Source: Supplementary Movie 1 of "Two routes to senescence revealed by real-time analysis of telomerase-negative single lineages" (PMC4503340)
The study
The authors use a microfluidic device and live imaging to follow single lineages of budding yeast (Saccharomyces cerevisiae, haploid W303 background) over many generations, with and without active telomerase, to study replicative senescence.

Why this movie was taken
It is the reference film for the method, using the telomerase-positive strain yT538. Cells are loaded into a small chamber lined with microcavities, under a constant flow of synthetic glucose medium at 30 °C. One microcavity is shown: its closed tip is at the left and it opens to the right. The position to watch over time is the tip. The film is phase contrast only, in grey, with no fluorescent marker shown. Images were acquired every 10 min; the clock printed at top left (hours and minutes) runs from 0 h 0 min to 95 h 40 min in the usable frames. No scale bar is visible in the frames supplied.

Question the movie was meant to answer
How do telomerase-positive cells behave in and around the microcavity over several days, and what happens to the cell at its tip?

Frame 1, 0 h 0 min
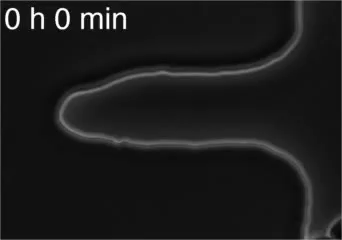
The system is a dividing population of haploid budding yeast kept in a dead-end pocket beside a chamber perfused with glucose medium. Each cell grows a bud, passes it one copy of its replicated genome, and separates from it; in rich glucose at 30 °C this typically takes about 90 minutes. A cell lodged at the closed tip can push its progeny only toward the opening, where flow should carry the excess away, so one lineage can be followed for days. Because replication and end processing shorten chromosome ends at each division, yeast without telomerase eventually trigger a DNA-damage checkpoint and stop dividing. This strain keeps telomerase, so its telomeres should hold their length. The film therefore tests whether division at the tip simply continues, and whether the tip cell stays, ages as a mother, or is replaced by its descendants.

At present no lineage is established: the cavity contains no cells from tip to mouth, and its wall is the only structure there. A curved, refractile edge beside the wall outside the mouth is probably a yeast cell in the chamber, though too little is visible to judge its budding state. The founder must still enter, carried by flow or pushed by neighbours' growth.

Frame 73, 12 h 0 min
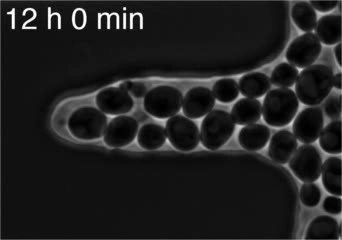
The yeast have multiplied from the chamber wall into the dead end, and a newborn there founded the tip lineage. Cells budding along the wall reached the mouth by 4 h and crowded it by 6 h, when a bud growing into the cavity led the way in. By 8 h about ten cells lined the cavity almost to its end. That is more than one or two leaders could produce in two hours at typical doubling times, so crowding behind, perhaps helped by flow, probably pushed in cells born outside.

The last stretch was covered by budding. At 7 h 40 min the leading cell put out a bud toward the end wall, and by 8 h 20 min this daughter held the tip with her mother directly behind. She is very probably the large tip cell of 12 h, because a cell of steadily growing size stays there from one 10-minute view to the next, apart from a brief slip back at 11 h 10 min. Now she has drawn slightly off the wall, and a faint spot in the gap may be a bud starting on that side. Other small buds show that growth continues, with no sign of arrest.

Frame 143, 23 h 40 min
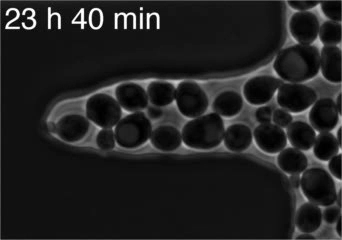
The yeast now hand the tip from mother to daughter again and again, by budding toward the closed end. The faint spot of 12 h enlarged, and by 13 h it was a daughter holding the tip, her large, vacuolated mother directly behind. This daughter budded against the wall in turn at 14 h 20 min, and wall-side buds that appeared around 16 h, 18 h and 21 h each grew into the tip in the same way. Each birth puts the older cell one place nearer the mouth, so the tip line runs through newborns while mothers leave it.

The inner cells also slipped back together at 17 h 20 min, leaving the tip empty until 17 h 50 min; ten minutes later the group had slid forward again. Growth is too slow for such a move, so a flow disturbance or sudden repacking probably caused it, and the leader was probably the same cell. A shorter gap at 22 h 30 min was filled by a small cell, probably a new bud.

The tip cell now carries a small bud facing the end wall. The number of cells changes little despite continued budding, implying that surplus progeny leave through the mouth. Some large cells show a paler, rounded interior, probably a big vacuole, as is common in older mothers.

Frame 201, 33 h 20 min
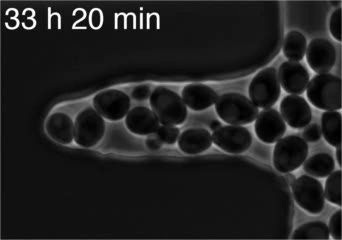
The yeast keep replacing the tip cell by its own daughter. The wall-facing bud of 23 h 40 min enlarged and by 24 h 10 min held the tip, her mother beside and behind her. She slipped a little off the wall at 25 h 20 min, was back ten minutes later, and grew into the large tip cell seen until 27 h 30 min. She then budded against the wall, and the new daughter filled the end by 28 h.

From about 29 h the leading cells drew back and left the tip open until 29 h 40 min. When the leader returned at 29 h 50 min she already had a tiny bud on the wall side, and by 30 h 20 min this daughter sat in the tip with her vacuolated mother behind. That daughter stayed for about two hours, budded toward the wall at 32 h 20 min, and her own daughter now holds the end. A retreat therefore need not break the line: the same cell probably led out and back, though ten-minute sampling cannot prove it.

Buds keep appearing deep in the cavity and at the mouth, while the cavity does not steadily fill, so progeny must be leaving. Open spaces show loose packing, which probably lets tip cells slip or rotate. Nothing suggests senescence or arrest.

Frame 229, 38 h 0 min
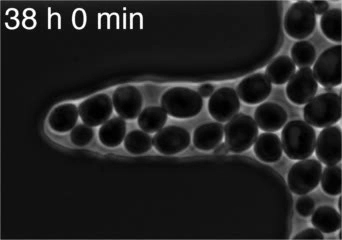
The yeast keep dividing, but for several hours no cell settles in the dead end. The daughter seated there at 33 h 20 min and her mother had pulled back by 33 h 50 min. The two leading cells then both budded into the open space, one at 34 h 10 min and the other at 34 h 40 min, so two newborns stood side by side just short of the wall at 35 h. One leader budded forward again at 35 h 50 min, and this daughter led close to the wall by 36 h 20 min; another forward bud followed at 36 h 30 min. The end opened once more at 37 h 10 min.

The medium cell now filling the tip is very probably the small leader of 37 h 10 min, one of these newborns, which reached the wall by 37 h 20 min and grew there. A smaller cell, a bud ten minutes ago, lies alongside.

Most cavity cells lie in two staggered files, yet their number has risen little despite repeated budding, so progeny must still be leaving. When two files reach the tip, daughters of either can win it, and the line is then decided by position as much as by birth. The population remains proliferative, without visible senescence.

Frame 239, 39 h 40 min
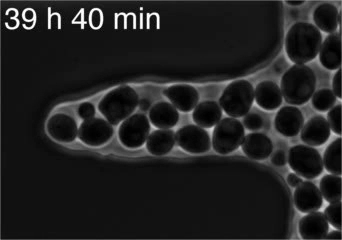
The yeast again show a newborn taking the tip, and they show growth pushing older cells outward. The cell that filled the dead end at 38 h, with its small neighbour, had drawn back slightly by 38 h 20 min. A tiny bud occupied the gap at 38 h 30 min, was clearly larger at 38 h 40 min, and by 38 h 50 min sat at the wall. It was probably the offspring of one of the two cells behind it, most likely the former tip cell, which it keeps touching.

From 38 h 50 min to 39 h 20 min, several buds deeper in the cavity enlarged in place. The innermost cells barely moved while those nearer the mouth travelled progressively farther outward, as expected when every cell adds volume behind a closed end. This is direct support for tip-to-mouth displacement by growth, in contrast to the sudden retreats, which move the innermost cells too.

The former tip cell is probably the one now directly behind the tip cell. A small bud beside it may start another cycle, its mother uncertain.

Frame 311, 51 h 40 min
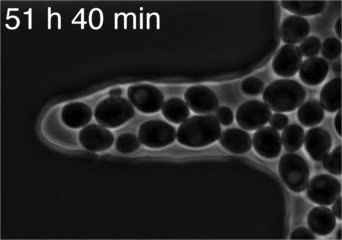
The yeast pass the tip through about five newborns here, and one displaced mother can be followed all the way out. The tip cell of 39 h 40 min did not stay: at 40 h 30 min a bud appeared between her and the wall, and by 41 h this daughter held the tip. The daughter then kept it for more than four hours, budding at least once toward the mouth, at 42 h, while she swelled and gained a pale, rounded interior, probably a vacuole. Bud direction thus seems to decide whether a mother stays.

She lost the tip when she budded toward the wall at 45 h 20 min. In the following views the large, vacuolated mother lies directly behind her daughter, then mid-cavity at 47 h 40 min, near the mouth by 49 h 40 min and in the mouth by 50 h 20 min, as expected if growth behind pushes her along. Meanwhile wall-side buds at 46 h 30 min, 48 h and 50 h 50 min took the front in turn.

By 51 h 40 min the leading cells had drawn back, probably through loose packing. Cavity numbers stay near a dozen over several cell cycles, so most progeny must leave. Small buds persist, with no sign of population-wide arrest.

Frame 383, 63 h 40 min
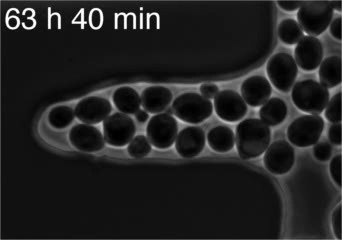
The yeast lose most of the middle of the cavity in one step, then rebuild it, and newborns keep taking the tip. A bud of one leading cell grew into the empty end from 52 h and became the vacuolated tip cell of 53 h 40 min. The group slipped back at 54 h 50 min and stood well off the wall until 55 h 40 min, after which a daughter led it in again. Her wall-side bud of 56 h 10 min held the tip by 57 h.

Between 58 h 10 min and 58 h 20 min the cells parted. Four inner cells moved in against the end wall, while those behind moved about two cell widths toward the mouth, leaving a wide gap. Growth cannot do this in ten minutes, so a flow or pressure disturbance probably did. The inner group kept budding, cells also returned from the mouth, and the gap had closed by about 60 h 20 min.

The large tip cell budded against the wall at 59 h 10 min; that daughter is the tip cell of 59 h 40 min and, larger, of 61 h 40 min. The group retreated at 61 h 50 min, and a wall-side bud of 63 h has now become the small leader ahead of two larger cells. A patch of chamber wall beside the mouth has lost its cells, probably swept off by flow. Small buds persist, without visible population-wide arrest.

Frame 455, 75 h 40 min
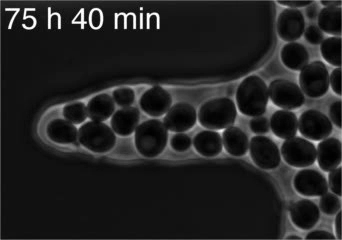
The yeast keep dividing, but this time the dead end stays open for hours and the cavity loses cells before refilling. The tip cell had grown and budded when the whole inner group slid back at 65 h 10 min, and the end then remained empty until about 68 h. The leading pair both budded into the space around 66 h 10 min, yet these newborns did not reach the wall. At 67 h 20 min open space also parted a small inner group from the mouth. Growth only adds volume, so a flow disturbance or sudden loosening probably carried cells out. A large leader reached the wall by 68 h 20 min, and the gap behind had closed by 68 h 40 min.

The group retreated again at 70 h and left the tip open until 71 h 20 min. The cell that then filled it budded against the wall at 71 h 40 min, and by 72 h 10 min her daughter held the tip. The daughter kept it until her own wall-side bud of 74 h 40 min took over by 75 h. This last daughter is the present tip cell, with a smaller cell beside her.

Pale, rounded vacuoles show in many large cells, as in earlier intervals. The bare wall beside the mouth was covered again by 65 h, too fast for local division, so neighbours must have moved in. There is no visible arrest.

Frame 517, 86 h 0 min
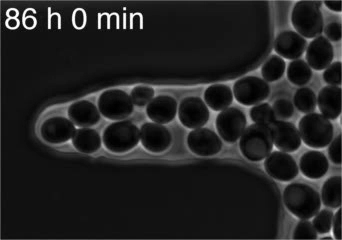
The yeast keep proliferating to 86 h, and the tip alternates between new daughters and empty spells. The group drew back at 76 h 10 min and a medium cell held the end again by 76 h 50 min. Her wall-side bud of 78 h had become the leading cell by 79 h 10 min. After another retreat around 80 h a rounder cell, one of the leading pair, filled the tip at 80 h 50 min. A wall-side bud of 81 h 40 min then took the tip by 82 h 10 min, with its vacuolated mother behind.

From 83 h 10 min to 85 h 40 min the end stayed open. A leading cell budded into the space at 84 h, and its daughter grew and led the group without reaching the wall. At 85 h 50 min the file had moved inward by more than a cell's width, and that daughter is probably the cell now filling the end.

Cavity numbers stay similar despite fresh buds, so progeny must still leave. Near the mouth, outlines overlap, suggesting crowding tilts or stacks cells, and one has a strikingly large vacuole.

At 90 minutes per cycle, 86 h allows at most roughly 57 divisions. Telomerase-negative bulk cultures lose growth only after about 60 to 80 doublings (PMC3636481), so the absence of visible arrest fits maintained telomeres but does not by itself show them.

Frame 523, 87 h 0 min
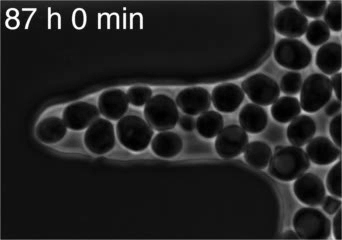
The yeast at the tip now show, step by step, a mother budding into the dead end and losing it to her own offspring. The cell that filled the tip at 86 h drew back slightly over 20 minutes. At 86 h 30 min a tiny bud stood between her and the wall; by 87 h it nearly fills the end, with the former occupant directly behind. This strengthens the replacement route inferred earlier, though phase contrast cannot show whether cytokinesis has finished. Enlargement within 30 minutes is quick, so the bud may have begun growing out of focus.

Several cavity cells also started buds between 86 h 10 min and 86 h 40 min. Inner cells shifted little, while a mid-cavity cell was carried almost to the mouth and the strikingly vacuolated cell moved out into the chamber. The overlapping outlines beside it cleared by 86 h 20 min, probably because outward movement relieved crowding. Division thus continues without visible arrest, while mothers are expelled and the tip passes to newborns.

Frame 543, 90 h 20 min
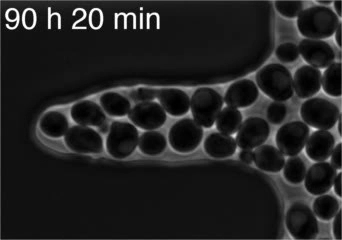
The yeast undo the takeover seen at 87 h, and the dead end is then won by another newborn. The newborn filled the tip at 87 h 30 min with a small bud at its junction with the former occupant. That bud more likely belonged to the older cell, since mothers usually rebud sooner than newborns, which must first grow in G1. It enlarged, and by 88 h it had slipped ahead of the first newborn to lead the group. Two daughters therefore competed for one place, and the later one passed the earlier.

Neither kept it. The leading cells slipped back, and the end was empty from about 88 h 40 min to 89 h 30 min. Winning the tip by birth therefore does not secure it. The recession was probably passive slippage.

By 89 h 40 min the file had jumped forward by more than a cell's width, too fast for growth alone; pressure from the growing mass, released suddenly, or a flow disturbance could do it. The cell now against the wall already had a tiny wall-facing bud. This bud grew in each 10-minute view, and at 90 h 20 min it is the round cell filling the end, with its mother directly behind. Buds persist from cavity to mouth, with no visible arrest.

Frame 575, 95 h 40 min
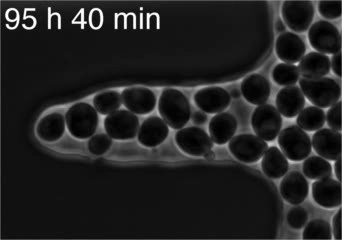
The yeast are still dividing at the last view, and daughters keep taking the tip from their mothers. The round cell of 90 h 20 min slipped slightly off the wall at 91 h 10 min, and ten minutes later a bud stood in the gap; by 91 h 50 min this daughter held the tip with her mother behind. Both fell back and the end was empty at 92 h 10 min. One of the two leaders budded forward at 92 h 20 min, and the bud grew as it advanced, leading close to the wall by 93 h. The tip cell, probably this daughter, was larger by 93 h 50 min.

At 94 h 50 min she carried a tiny bud against the wall. That bud grew in each following view and is the medium cell now filling the end, with the larger mother directly behind, so the film closes on the same mother-to-daughter replacement.

Along the chamber wall, flow probably swept off a patch of cells by 91 h 10 min. It was covered again within an hour, faster than local division allows, so neighbours must have moved in.

Small buds still appear after nearly four days, without visible population-wide arrest. This fits telomerase-maintained proliferation, carried by a succession of newborn tip cells rather than one long-lived mother.

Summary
Budding yeast turn the dead-end cavity into a conveyor: growth behind a closed end pushes older cells toward the mouth, and progeny must leave because cell numbers stay near a dozen. The cavity was empty at 0 h. Cells reached the mouth by 4 h and lined most of the cavity by 8 h, and a bud born on the wall side of the leading cell held the tip by 8 h 20 min.

From then on, the main way the tip changed hands was birth. More than twenty times a bud appeared between the tip cell and the end wall, grew within about half an hour to hold the end, and left its mother directly behind, for example at 12 h, 23 h 40 min, 45 h 20 min, 71 h 40 min, 86 h 30 min and 94 h 50 min. One displaced, vacuolated mother travelled from the tip at 45 h 20 min to the mouth by 50 h 20 min. Cells also slipped back together, leaving the tip open, briefly at 17 h 20 min but for hours at 65 h 10 min to 68 h and 83 h 10 min to 85 h 40 min. The cavity was partly cleared at 58 h 20 min and 67 h 20 min, then refilled within about two hours. Small buds persisted through 95 h 40 min without visible population-wide arrest. Telomerase fits this persistence, though telomeres were not observed.

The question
The movie answers most of it. Telomerase-positive yeast still bud in and around the cavity after nearly four days, and the cell at the tip is repeatedly replaced by its own daughter, so the tip line is a chain of newborns rather than one ageing mother. The 10-minute views show these replacements directly. Continuity across the retreats and the two clearings is only probable, because leading cells change places there. For comparison, the study's film of a strain whose telomerase was switched off at about 19 h shows cavity cells becoming very large by 77 to 84 h, with a collapsed cell at the tip at 88 h; nothing like that happens here. In later lineage data, abnormally long cycles were extremely rare in cells with telomerase (PMC8502270). One cavity still cannot give a rate.

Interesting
1. Tip cells retreat, and return, by more than a cell's width within ten minutes, too fast for growth. Flow or pressure disturbances, or sudden repacking, may cause it, so a lineage could be lost without any cell dying. I am confident of the moves, not the cause. Neighbouring cavities could be checked for simultaneous shifts while flow is varied and tracer beads are followed.

2. Tip cells often bud toward the wall. Haploids normally bud in an axial pattern, beside the last division site (PMC10617600), which should point a new tip daughter's first bud back toward her mother. W303 often carries a defective BUD4 allele that weakens this pattern, and cells may also rotate. Bud position could therefore decide whether mother or daughter keeps the tip. This is speculative; bud-scar staining and a BUD4-repaired strain would test it.

3. The tip cell of 41 h to 45 h 20 min kept her place while she budded toward the mouth, and she became large and vacuolated before a wall-side bud displaced her. Bud direction may thus set how long a mother is retained and how old she grows there. This rests on one clear case; a vacuolar-membrane marker with bud counts in many cavities would test it.

